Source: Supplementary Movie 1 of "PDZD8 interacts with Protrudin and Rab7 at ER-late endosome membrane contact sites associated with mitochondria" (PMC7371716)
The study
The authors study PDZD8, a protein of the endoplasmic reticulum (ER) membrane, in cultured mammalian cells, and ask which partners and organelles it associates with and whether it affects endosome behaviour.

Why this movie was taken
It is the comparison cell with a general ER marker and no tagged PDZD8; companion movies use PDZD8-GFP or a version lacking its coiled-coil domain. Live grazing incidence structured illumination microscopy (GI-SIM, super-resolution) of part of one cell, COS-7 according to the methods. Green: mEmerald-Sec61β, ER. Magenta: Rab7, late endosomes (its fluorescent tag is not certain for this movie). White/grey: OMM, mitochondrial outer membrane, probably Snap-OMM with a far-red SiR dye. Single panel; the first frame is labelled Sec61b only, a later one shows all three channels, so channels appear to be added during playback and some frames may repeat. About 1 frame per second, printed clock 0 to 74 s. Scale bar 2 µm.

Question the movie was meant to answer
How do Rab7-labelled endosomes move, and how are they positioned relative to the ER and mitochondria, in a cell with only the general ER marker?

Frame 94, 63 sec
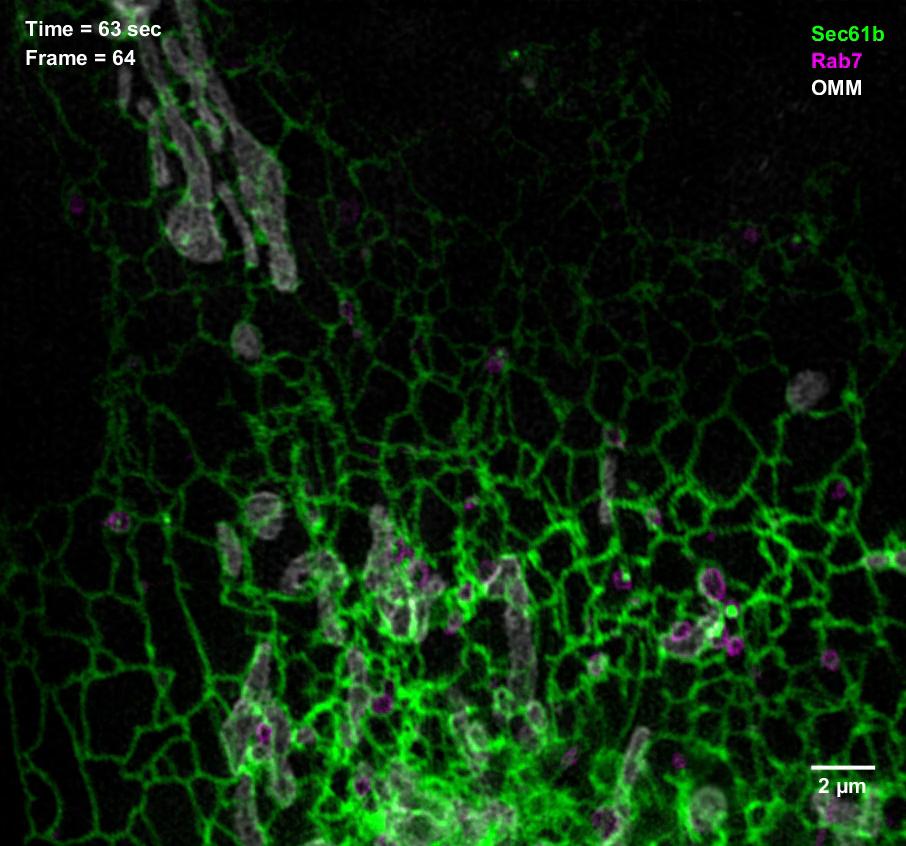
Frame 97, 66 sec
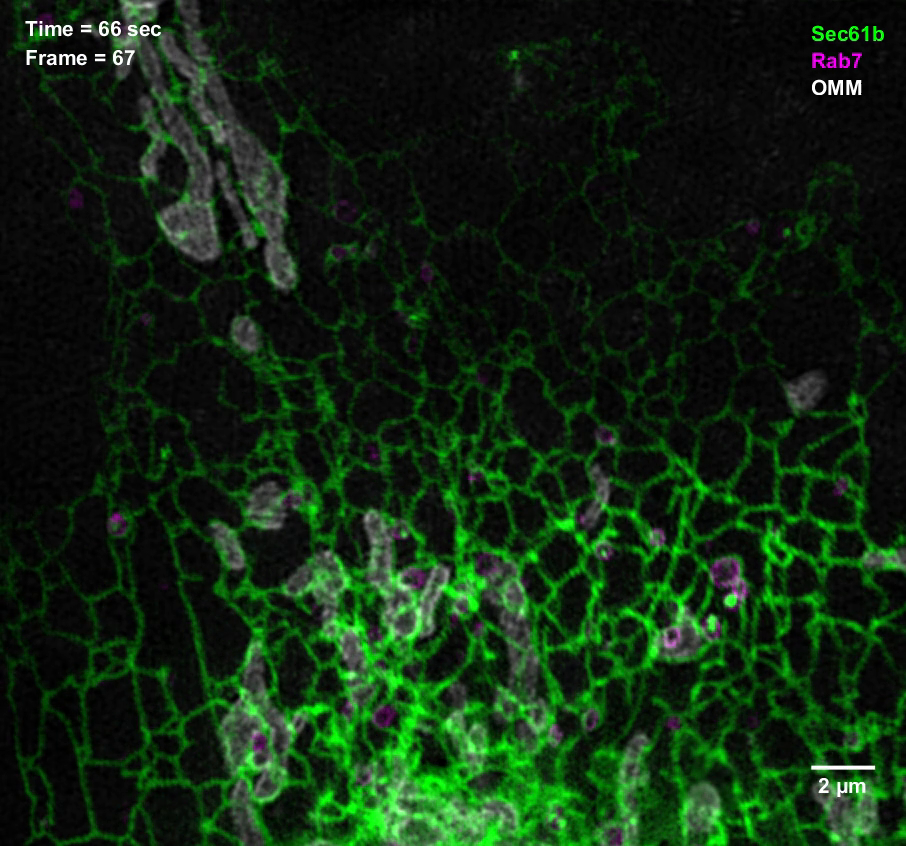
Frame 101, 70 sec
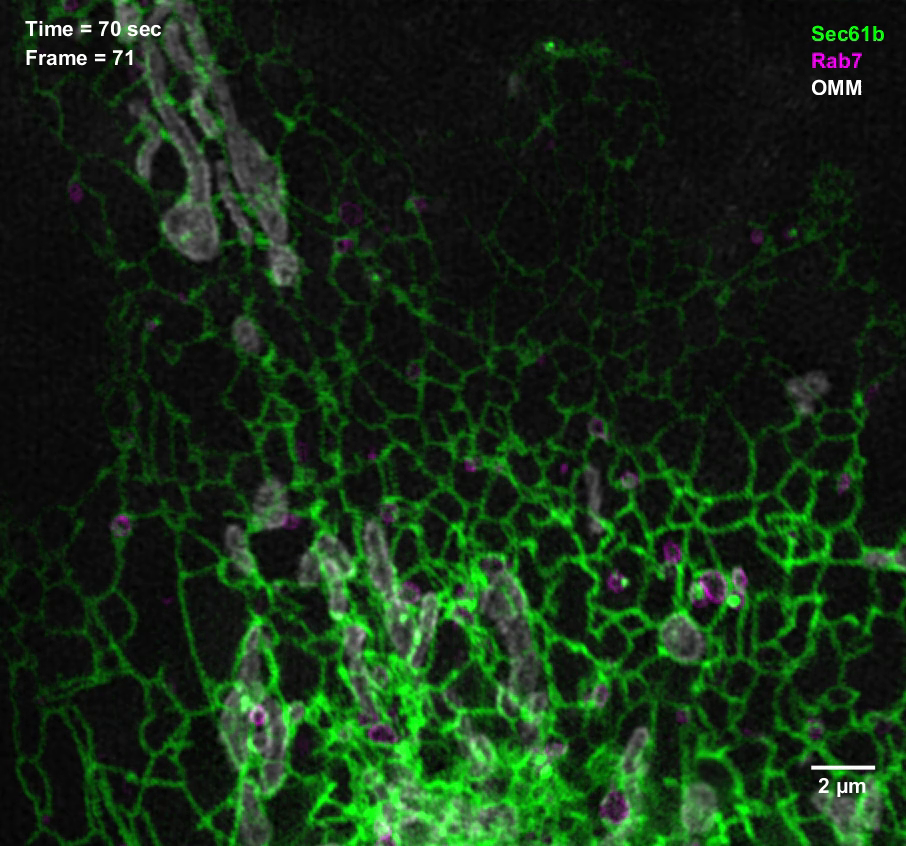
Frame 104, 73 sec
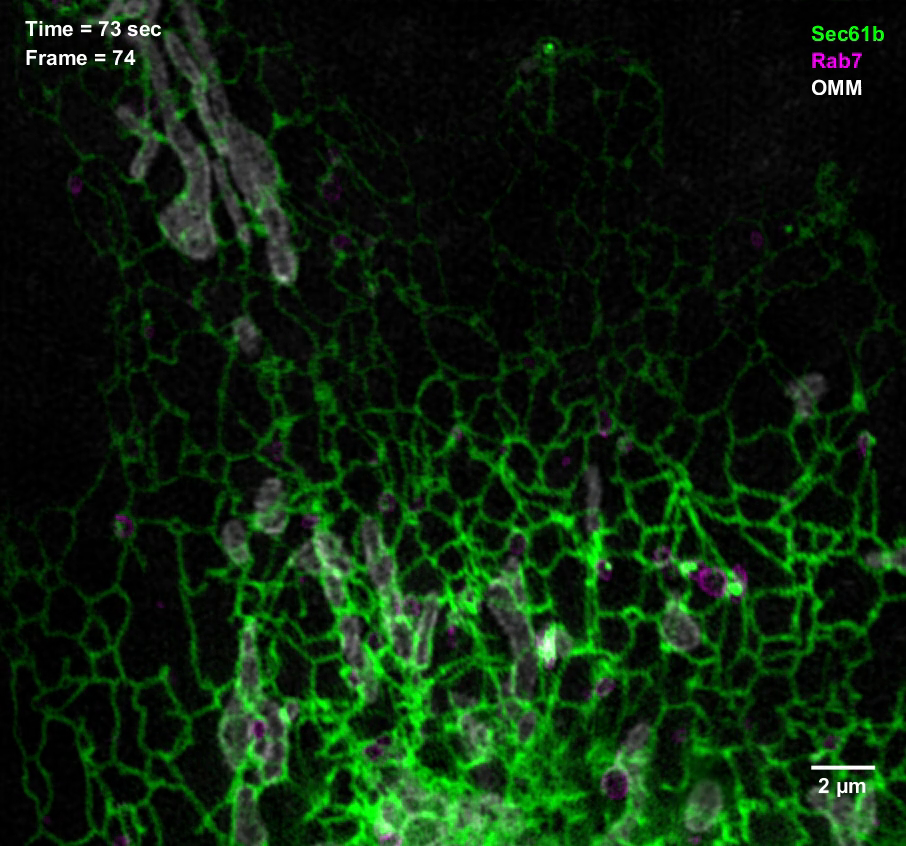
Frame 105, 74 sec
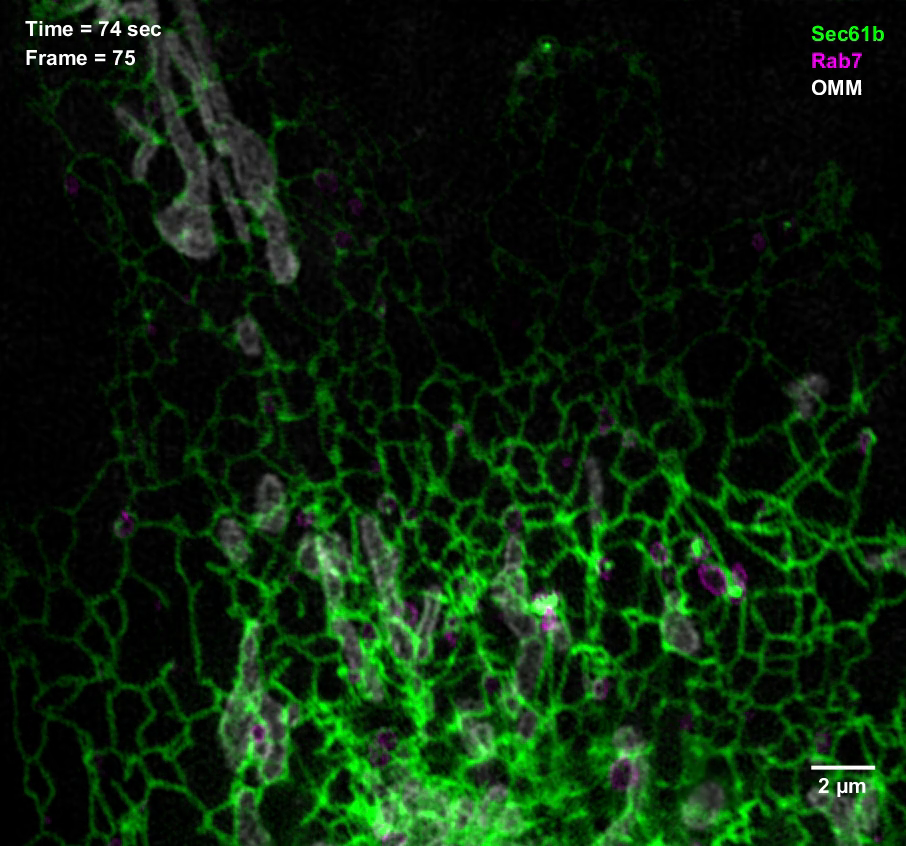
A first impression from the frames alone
A very bright compact Sec61β body with OMM-like signal shoots out of the centre with a Rab7 spot at its rear. Seen: an object brighter than nearly anything else appears beside the long mitochondrion at 73 s and is farther outward at 74 s, with Rab7 at its rear. Its striped look probably comes from fast motion during SIM acquisition. No equally bright compact body is obvious there at 71 s in the sheets. Inference: a late endosome carrying or dragging a compact ER mass, an ER-phagy or whorl-like fragment, or a mitochondrial piece wrapped in ER. Known biology offers ER-endosome towing, but a dense mass larger than a tubule tip is not the usual picture. The movie ends before its fate is seen.

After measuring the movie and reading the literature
Bright ER lump travels outward beside an endosome
In one event at the end of one movie, a compact, very bright piece of ER marker leaves the crowded cell centre at up to about 2 micrometres per second, with a late endosome behind it and a small mitochondrion displaced in the same seconds.

The decisive tests come first, because they cannot be run here: attachment, ER continuity, motor dependence, LC3/LAMP1/lumen markers and raw SIM phases. What follows rests on one event in one cell.

The body is real, but it does not burst into view at 73 s. By frame 98 (67 s), probably 96-97, two bright Sec61β lumps already sit on a roughly 1 µm disc of red/blue signal near the dense centre. They creep outward at 0.1-0.6 µm/s and then make three fast steps of 2.0, 1.4 and 1.3 µm/s, about 6 µm in all. Those are ordinary motor speeds (established knowledge).

One Rab7 vesicle first approaches the body (frames 97-100), then turns and goes outward behind it; one small mitochondrion leaves its place in the same seconds, while its neighbour stays. Against towing, the body leads, the vesicle trails by 1.2 µm at frame 103, and its Rab7-only signal is weak at frames 101 and 104. Possible trailing ER is a modest change.

The OMM-like signal is unsettled. Mitochondrial signal adds to every channel and green is clipped, so OMM and Rab7 cannot be separated in the body. Simple bleed-through is unlikely, because most saturated ER has little red. Striping at frame 104 has one period in both channels but barely exceeds other objects.

I then asked whether compact Sec61β bodies in this cell belong with late endosomes. Of 305 repeated detections, 42.6% lie within 0.9 µm of Rab7, against 25.0% of ordinary ER peaks nearby. Of 18 tracks, 8 keep Rab7 close in most frames: 5 of 7 that travel more than 1 µm, 3 of 11 that do not. So the association is partial, stronger for moving bodies; detections are not independent, some tracks may be one body re-linked, and the final body was outside this test. Clear pairs are visible at several times.

The other three movies lack Sec61β. The paper's passages do not mention the body; its Supplementary Fig. 5 map stops at 50 s, and its Sec61β 'spheres' are rings in PDZD8-expressing cells. ER hitchhiking on motile lysosomes is published (PMC8302662), as are ER-lysosome-mitochondrion contacts (PMC8429648) and engulfment of ER by endolysosomes (PMC6838186). What remains new is the compact form and the mitochondrion displaced alongside, once. I rate it a new case of a known kind, with ER cargo in an endolysosome as the main rival.

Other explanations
1. ER cargo inside an endolysosome (micro-ER-phagy or autolysosome), about 20%. For: two green lumps on a roughly 1 µm disc of red/blue signal at f97-100. Against: no closed Rab7 ring is resolved around the lumps; no LC3 or LAMP1; recurring bodies mostly look beside, not inside, Rab7 rings.
2. Optical or reconstruction effect as the main cause of the conspicuous brightness, about 10%. For: brightness rises as the body leaves thick cytoplasm and moves fast; stripes share period in two channels. Against: saturated and compact already at f98-102; neighbours in the same frames are sharp.
3. Multi-colour autofluorescent granule, about 8%. For: signal in all rendered channels. Against: at f98-102 green dominates. Not excluded.
4. Chance overlap of a mitochondrion and ordinary ER, about 5%. For: a mitochondrion overlaps at f103. Against: it is separately visible at f104-105 and the bright body persists over about 6 µm.
Remainder (about 2%): other.

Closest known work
Nearest opened: PMC8302662 (passages): ER hitchhiking on motile lysosomes in neurons; cites Arl8b/SKIP for ER tubule hitchhiking. Same: ER moving with a motile endolysosome. Differs: no compact mass or moving mitochondrion in the passages read. What is left as new is only the compact, bright form and the mitochondrion displaced at the same time, in one event.
PMC7371716 (source, opened): ER-late endosome-mitochondria three-way contacts; persistent, with PDZD8 overexpression, not a travelling lump.
PMC8429648 (passages): ER-lysosome-mitochondrion contacts in COS-7, linked to fission; no joint fast run in the passages read.
PMC6838186 (passages): RAB7/LAMP1 endolysosomes engulf ER after ER stress; would fit rival 1, but different treatment and markers.
Abstract only: PMC8486381 (proinsulin Akita puncta in ER), PMC8316374 (ER tether slows endolysosomes), PMC6019657 (tagged Sec61β can bundle ER and microtubules).

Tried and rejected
Sudden appearance at 73 s: rejected. OMM/Rab7 unmixing: impossible under clipped green. White overlap as unique: rejected; smoothed three-channel overlap is higher at mitochondria at f21-31 (217). Simple Emerald bleed-through: unlikely, not excluded. Stripe test: weak excess only. Repeated frames at the end: none, differences 8.9-12.2 at f95-105. 'Compact Sec61β bodies always ride on Rab7 endosomes': rejected, 8 of 18 tracks. Repeat in other movies: no Sec61β. Literature searches gave no compact Sec61β body carried by endosomes; the original GI-SIM and late-endosome/ER network papers were not returned, so absence is weak evidence.

